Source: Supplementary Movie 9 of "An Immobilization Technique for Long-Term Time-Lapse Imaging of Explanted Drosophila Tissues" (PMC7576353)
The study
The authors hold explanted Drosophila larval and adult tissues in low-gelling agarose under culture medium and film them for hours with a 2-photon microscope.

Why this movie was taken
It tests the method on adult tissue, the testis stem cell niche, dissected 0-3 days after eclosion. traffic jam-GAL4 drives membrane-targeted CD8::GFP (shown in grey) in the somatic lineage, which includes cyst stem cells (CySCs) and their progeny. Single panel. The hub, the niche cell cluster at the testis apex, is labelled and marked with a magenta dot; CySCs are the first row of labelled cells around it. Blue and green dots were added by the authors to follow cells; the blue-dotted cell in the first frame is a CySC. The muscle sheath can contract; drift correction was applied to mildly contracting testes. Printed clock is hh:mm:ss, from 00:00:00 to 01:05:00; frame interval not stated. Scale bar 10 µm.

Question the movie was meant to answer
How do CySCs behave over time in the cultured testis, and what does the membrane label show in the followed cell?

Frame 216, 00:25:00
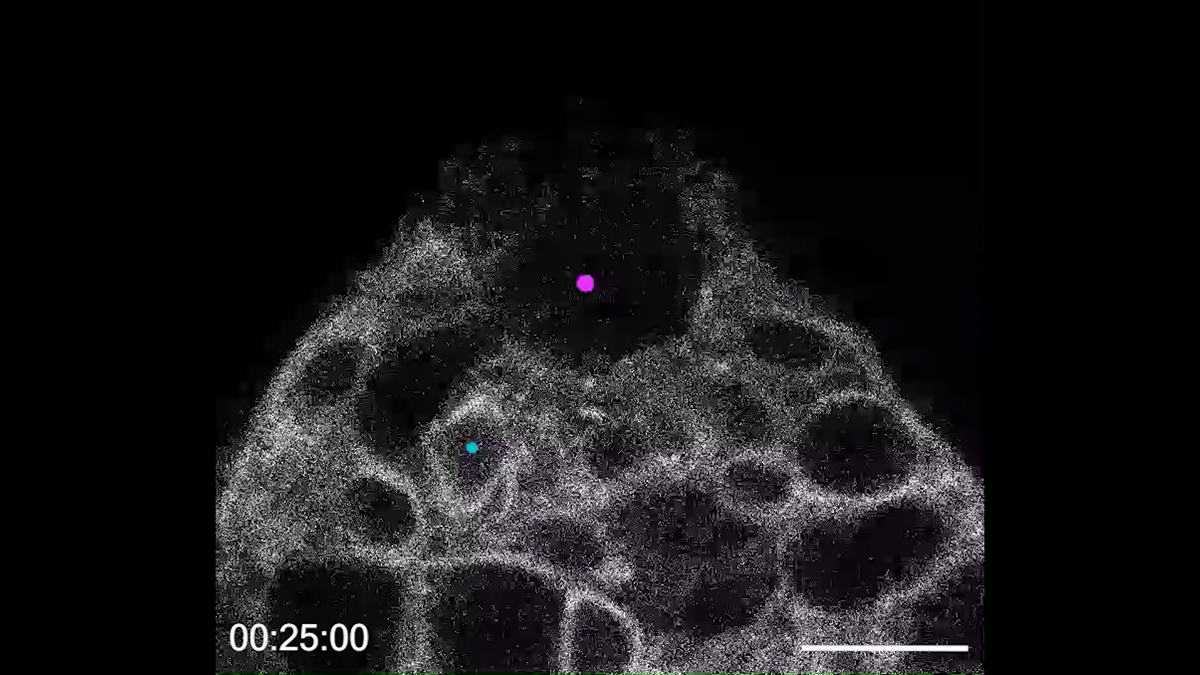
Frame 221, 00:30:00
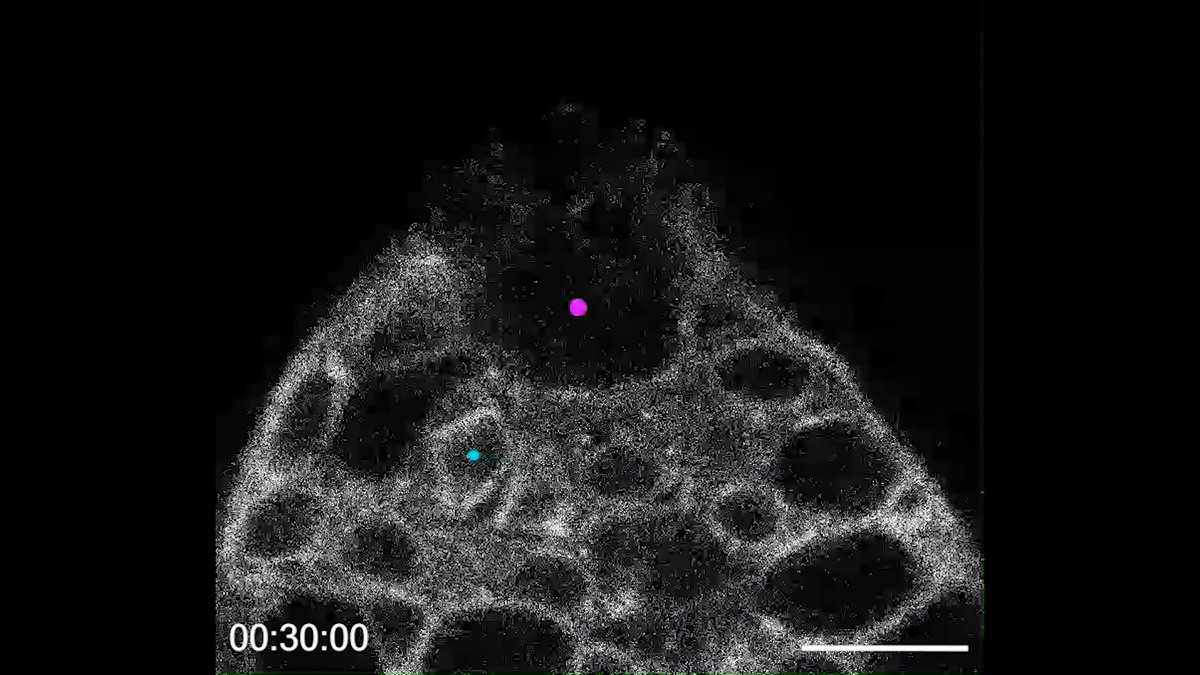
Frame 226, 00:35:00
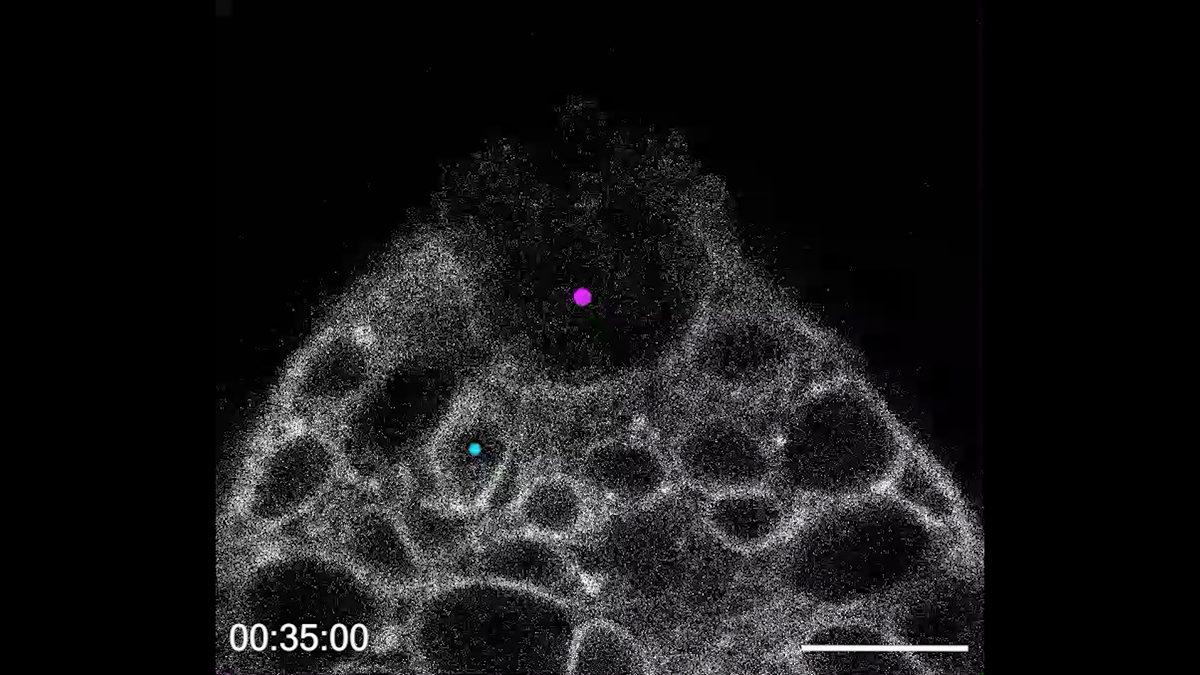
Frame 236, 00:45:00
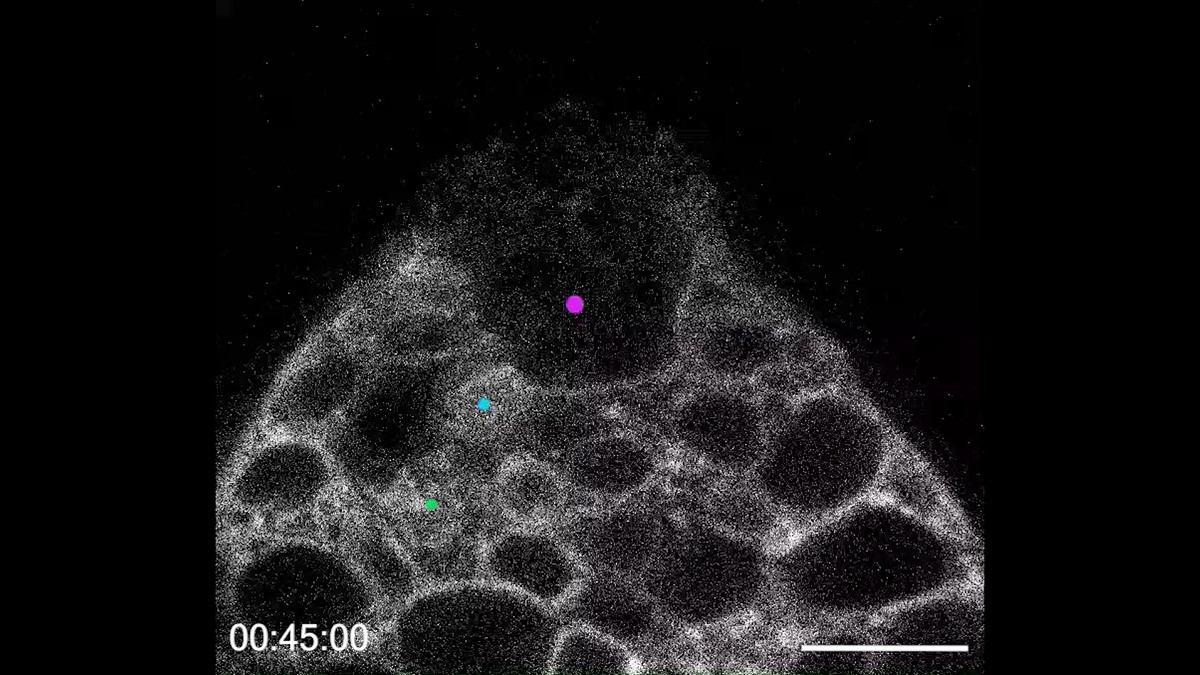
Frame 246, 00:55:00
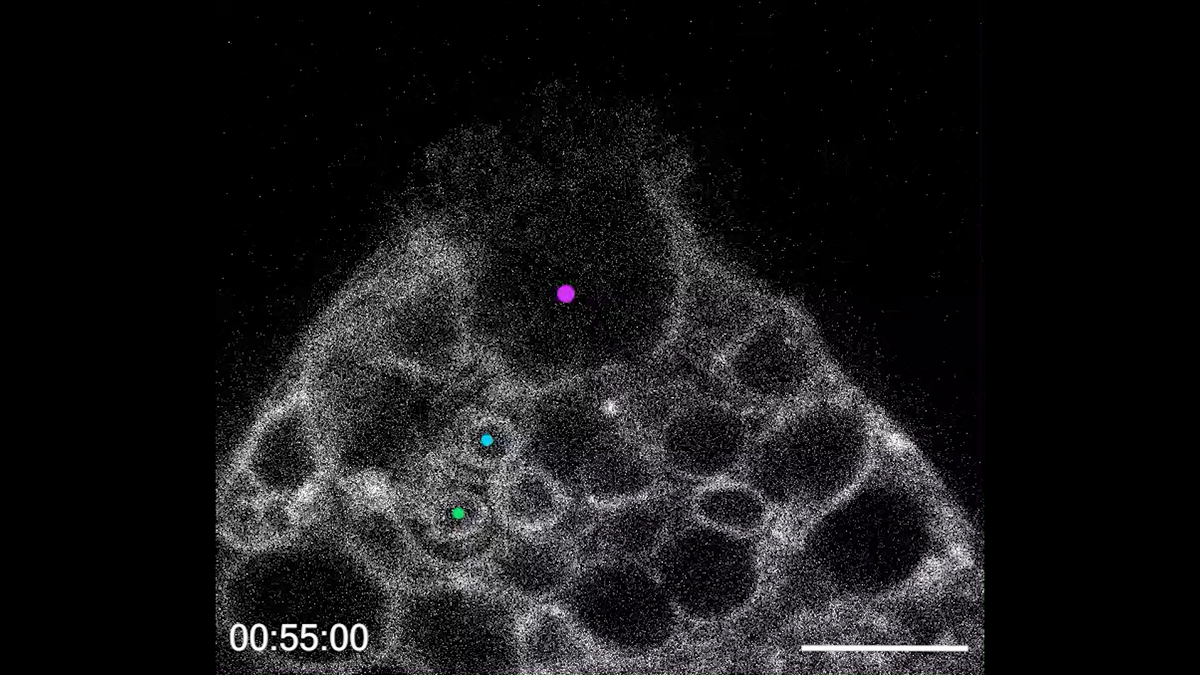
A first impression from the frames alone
The labelled border keeps a dark core for at least ten minutes, then gives way abruptly to label filling the whole cell. Frames: at 00:25, 00:30 and 00:35 an angular CD8::GFP border encloses a core at about 40% of border brightness. At 00:40 the interior is about 70%, and at 00:45 about 90-100% in both daughters. Neighbouring somatic nucleus-like rings, beside the CySC and on the opposite flank, keep dark interiors at 00:40-00:50, so the filling seems specific to this cell rather than a change of focus or gain. Established: CD8::GFP also marks ER and nuclear envelope, and fly neuroblasts use semi-closed mitosis. Inference: the CySC keeps a membrane barrier around its spindle until about anaphase, then remodels it in under ten minutes. The late, step-like timing is the interesting part, and membrane markers could use it to stage CySC mitosis.

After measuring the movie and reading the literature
Dividing stem cell's nuclear outline briefly fades
In one dividing fly testis support stem cell, the membrane outline around a dark centre lasts until the cell stretches, cannot be seen at one five-minute time point, and then returns as two small nuclei, broadly as known for fly brain stem cells.

A cyst stem cell in the fly testis divides in this movie, and the membrane label shows an inner outline as well as the cell edge. The first reader proposed that the outline guards a dark core until late in mitosis, then gives way abruptly to label throughout the cell. The first half holds. The second rests on one time point, and the only other division examined does not show it.

The stretch contains six real images, five minutes apart. From 25 to 35 minutes the outline is angular and its core is dark, at 0.31-0.38 of rim brightness. A separate outer outline lies beside it, so the inner one is very probably nuclear or spindle envelope. At 40 minutes the cell is stretched and striated but not filled: each end still has a core dimmer than any of 40 cytoplasm positions tested, although one hand-picked patch matched it. At 45 minutes neither daughter has a detectable core (0.84 and 0.81), while artificial cores of 0.8 µm radius give 0.37-0.60 in the same image. Rings are visible again at 50 minutes, though by number only one daughter stands clear of cytoplasm texture then, and the other only at 55.

Two measurements count against a real filling. The neighbouring nucleus also brightens at 45 minutes, from 0.36 to 0.50, so the section shifted. In Movie 10 a second cyst stem cell shows the diamond outline, but its core stays at or below 0.43. That division leaves the plane, so the test is weak.

The best explanation is ordinary semi-closed mitosis: the envelope lasts around the spindle, elongates and reseals around compact chromosomes, and the new nuclei swell. Neuroblasts with the same label do this, although their boundary is described as continuous. The mechanism is untested here, because there is no chromatin, spindle or lamin marker and no z-stack. 'Barrier' should be dropped: in neuroblasts the membrane persists while nuclear protein already leaks out at prometaphase.

The source paper already reports persistence and suggests closed or semi-closed division. Its Figure 5B includes the blank 45-minute image, and the passages read do not mention the loss. In male meiosis, layered membranes are described as lasting to anaphase and gone before telophase.

What is left as new is a small caveat to 'throughout', from 1 of 2 divisions at one time point. A brief open stage is not excluded, but I put it at about 8%. A fast z-stack with chromatin and lamin markers would settle it.

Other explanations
(a) Focus or section change is the main cause of the blank 45 min image (about 20%; likely contributory anyway). FOR: neighbour rises 0.36 to 0.50; tissue shifts between images; Movie 10 never fills. AGAINST: both daughters blank together at 0.80-0.84, and smooth change on either side. A plane missing both nuclei would still give this result and is not excluded.
(b) True loss of the envelope boundary at anaphase, a late open stage (about 5-8%). FOR: no boundary at 45 min although the search finds synthetic 0.8 µm cores. AGAINST: striated layers and cores at 40 min, rings at 50 min; needs lamin or inner-membrane markers.
(c) The dark core at 25-35 min is an obliquely cut interphase nucleus (about 2%). AGAINST: the followed cell turns angular, shows an outer outline and yields two daughters; Movie 10 repeats the diamond.
(d) Display or bleach correction (about 2%). Bleach correction was available and used in the paper, but within-image ratios in neighbours do not follow the change.

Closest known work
Nearest: PMC8491657 (opened in part): neuroblasts with CD8::GFP plus a spindle marker. Same: persistent membrane boundary, elongation, resealing into two nuclei that grow, multilayered fenestrated envelope. Differs: neuroblasts, asymmetric, spindle marker; boundary described as continuous throughout; diffusion barrier shown lost at prometaphase. Left as new: a CySC image without a visible boundary at one time point.
PMC7576353 (source, opened): same cell; persistence reported, transient loss not found.
PMC5004606 (opened in part): male meiosis; spindle envelope persists; cites multilayered membranes kept to at least anaphase I and gone before telophase I. Similar timing, different cell.
PMC4331435 (opened in part): embryo ER lines the spindle and gathers around chromosomes and midzone at telophase. Same membrane behaviour, syncytial embryo.
PMC11586520 (abstract only): female germline stem cells divide with an intact but permeable envelope.
No further CySC study of this appeared in the searches.

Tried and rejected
Ratios at the authors' dots alone exaggerate filling, because a small nucleus can lie off the dot; replaced by a best-centre search with a 40-position null and synthetic cores per image (35 min used as the positive case, 0.31 against a null minimum of 0.57). The dots look like dark cores after smoothing, so the dim spots at 45 min in a check are annotation. The automatic dark-blob control picked up cytoplasm texture and stopped after 25 min; its controls are not used. A control of 0.79 at 55 min became 0.51 when re-centred. A check returned nothing. The hand-picked null of three patches was too small and is superseded, though its 0.59 at 40 min is reported.

